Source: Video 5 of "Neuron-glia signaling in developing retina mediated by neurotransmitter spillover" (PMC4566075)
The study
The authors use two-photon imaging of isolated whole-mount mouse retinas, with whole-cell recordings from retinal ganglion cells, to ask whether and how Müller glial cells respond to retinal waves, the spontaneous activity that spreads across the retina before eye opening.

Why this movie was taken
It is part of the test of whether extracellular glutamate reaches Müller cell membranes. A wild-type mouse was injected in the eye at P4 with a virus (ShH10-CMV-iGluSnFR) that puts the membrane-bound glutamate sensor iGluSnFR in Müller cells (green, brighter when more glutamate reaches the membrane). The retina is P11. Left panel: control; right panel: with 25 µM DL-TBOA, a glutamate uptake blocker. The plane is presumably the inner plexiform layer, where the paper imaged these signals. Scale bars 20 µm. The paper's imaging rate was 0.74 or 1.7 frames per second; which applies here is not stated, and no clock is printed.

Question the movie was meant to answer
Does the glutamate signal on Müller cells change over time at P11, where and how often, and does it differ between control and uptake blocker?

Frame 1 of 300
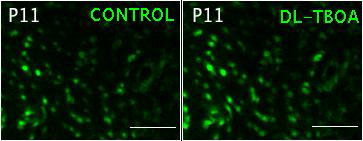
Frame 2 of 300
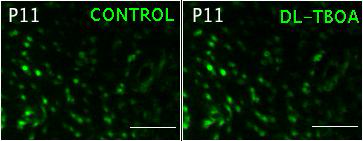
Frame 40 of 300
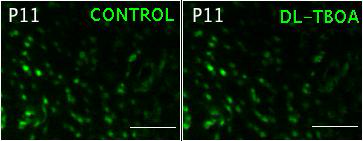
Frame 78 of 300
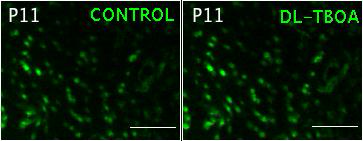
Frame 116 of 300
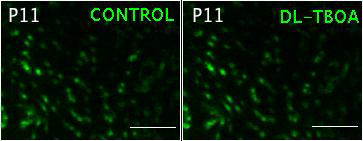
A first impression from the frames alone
Control glia are silent for almost the whole clip, then receive one full-size sweeping surge. Seen: no clear surge until 295-296, when the ring side rises about 50-65% and the far side about 50% one frame later. The silence lasts about 173 or 397 s, depending on imaging rate, whereas other work reports about 60 s between glutamatergic waves (PMC4861735). Working uptake that merely attenuated each wave should leave many small rises, but only three doubtful one-frame lifts appear. Inference: spillover to glia may be threshold-like, with uptake catching most waves and failing for a strong one, or few waves crossed this field.

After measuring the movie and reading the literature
Control glia get small patchy glutamate signals too
In this one clip with glutamate uptake working, glutamate reached nearly all glial processes once, near the end, but at least three (up to six) brief local signals came before it, so the glia were not silent and a threshold is not shown.

The test that would decide this claim cannot be run: the clip has no ganglion cell trace, and its control half does not match the recording in Figure 4B (best 2 of 6 events at any lag). How many waves crossed the field, and how strong they were, is unknown.

What is seen. Müller glia take up glutamate that leaks from synapses during retinal waves. In this control clip one surge sweeps in from the right at frames 295-297. The field mean peaks at +47%, and 96% of 68 glial ROIs respond, at a median of +53%, within the range of the larger events under the uptake blocker. I found no splice, repeated frames or copying from the neighbouring panel.

The preceding silence is not real in the strict sense. With windows fixed without reference to the events, 6 of 286 earlier frames hold a local rise larger than any fall: 69, 145, 197, 201, 210 and 285. Three (145, 197, 201) pass every test; the others are probable, since 69 failed an earlier regional test and 210 and 285 were weak or absent by another. A second run extended through the surge gave a larger negative excursion because surge frames entered its baseline; I discount it but report it. A field-wide rise at one-fifth of the surge would have been found in 55 of 55 trials, at one-tenth in 48, at one-twentieth in only 6.

A threshold is not supported. In the firm patches up to 31% of ROIs respond, at about half the surge's amplitude, and 15 blocker events range from 31 to 100% in extent with amplitude tending to follow. Against this, control extent has nothing between 31 and 100%. Patchy spillover is the likeliest reading, but waves clipping the edge of the field remain possible, and cause is untested.

The main fact is in the paper: 6% of glial ROIs respond at P11, rising to 31% with the blocker, and Figure 4B shows small variable bars beside a wave-receiving ganglion cell. All 15 blocker events in that figure align with this movie within a frame. The control surge is not plotted there. Video 1 glial calcium shows only 9-11% events in P11 control, so the surge repeats in 0 of 1 comparable movies.

What is left as new is one unplotted field-wide event in one clip. It cannot establish how uptake fails; many paired glial and ganglion cell recordings would.

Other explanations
(a) Few waves crossed the field fully; patches are wave edges and only the last wave swept it. For: stage III waves are ~0.2 mm2 and ~60 s apart. Against, from other recordings only: about six large RGC events in Figure 4B control, three neuronal rises in Video 4 control. Not excluded. ~24%. 
(b) Threshold-like failure of uptake on a strong wave. For: one near-full event after weak ones, with no control event of 32-99% extent. Against: intermediate patches, graded events in DL-TBOA, no measure of wave strength, n=1. ~8%. 
(c) Early DL-TBOA exposure or a mislabelled ending. For: the surge resembles DL-TBOA events and comes at the end; Figure 5 supplement 1B shows the lab also recorded during the first minutes of DL-TBOA, at P9. Against: drug recordings otherwise start 10 min after perfusion; no splice seen. ~6%. 
(d) Focus shift, display or bleed between panels. Against: the surge propagates and decays; DL-TBOA events at 119, 155, 182 and 240 leave no control rise. ~2%.

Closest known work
Nearest: PMC4566075 (source; passages and figures opened): same preparation; reports rare, partial glial glutamate signals in P11 control. Left as new: only that one control clip holds one near-100% event, unplotted. PMC8806189 (opened, passages): variable participation of Müller compartments in P9-P12 waves; calcium, not glutamate. PMC4861735 (opened, passages): ~60 s interval, ~0.2 mm2 waves, uptake limits glutamate spread, Müller cells depolarise in stage III waves. PMC8856507 (opened, passages): review of spillover onto Müller glia. PMC7255799 (abstract only): iGluSnFR can compete with transporters. No paper found in my searches tests a spillover threshold on developing Müller glia.

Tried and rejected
Splice or repeats at the end (not seen). Bleed between panels (rejected). Plane drift hiding early events (a matching DL-TBOA plane still surges). Hidden field-wide rises above about 10% of the surge (injection). Counting waves by matching the control clip to the Figure 4B RGC trace (failed). My earlier dismissal of frame 69 (revised to probable). A regular one-response-per-wave rhythm: dropped, because the events cluster (197/201/210, 285/295) and no RGC trace exists.

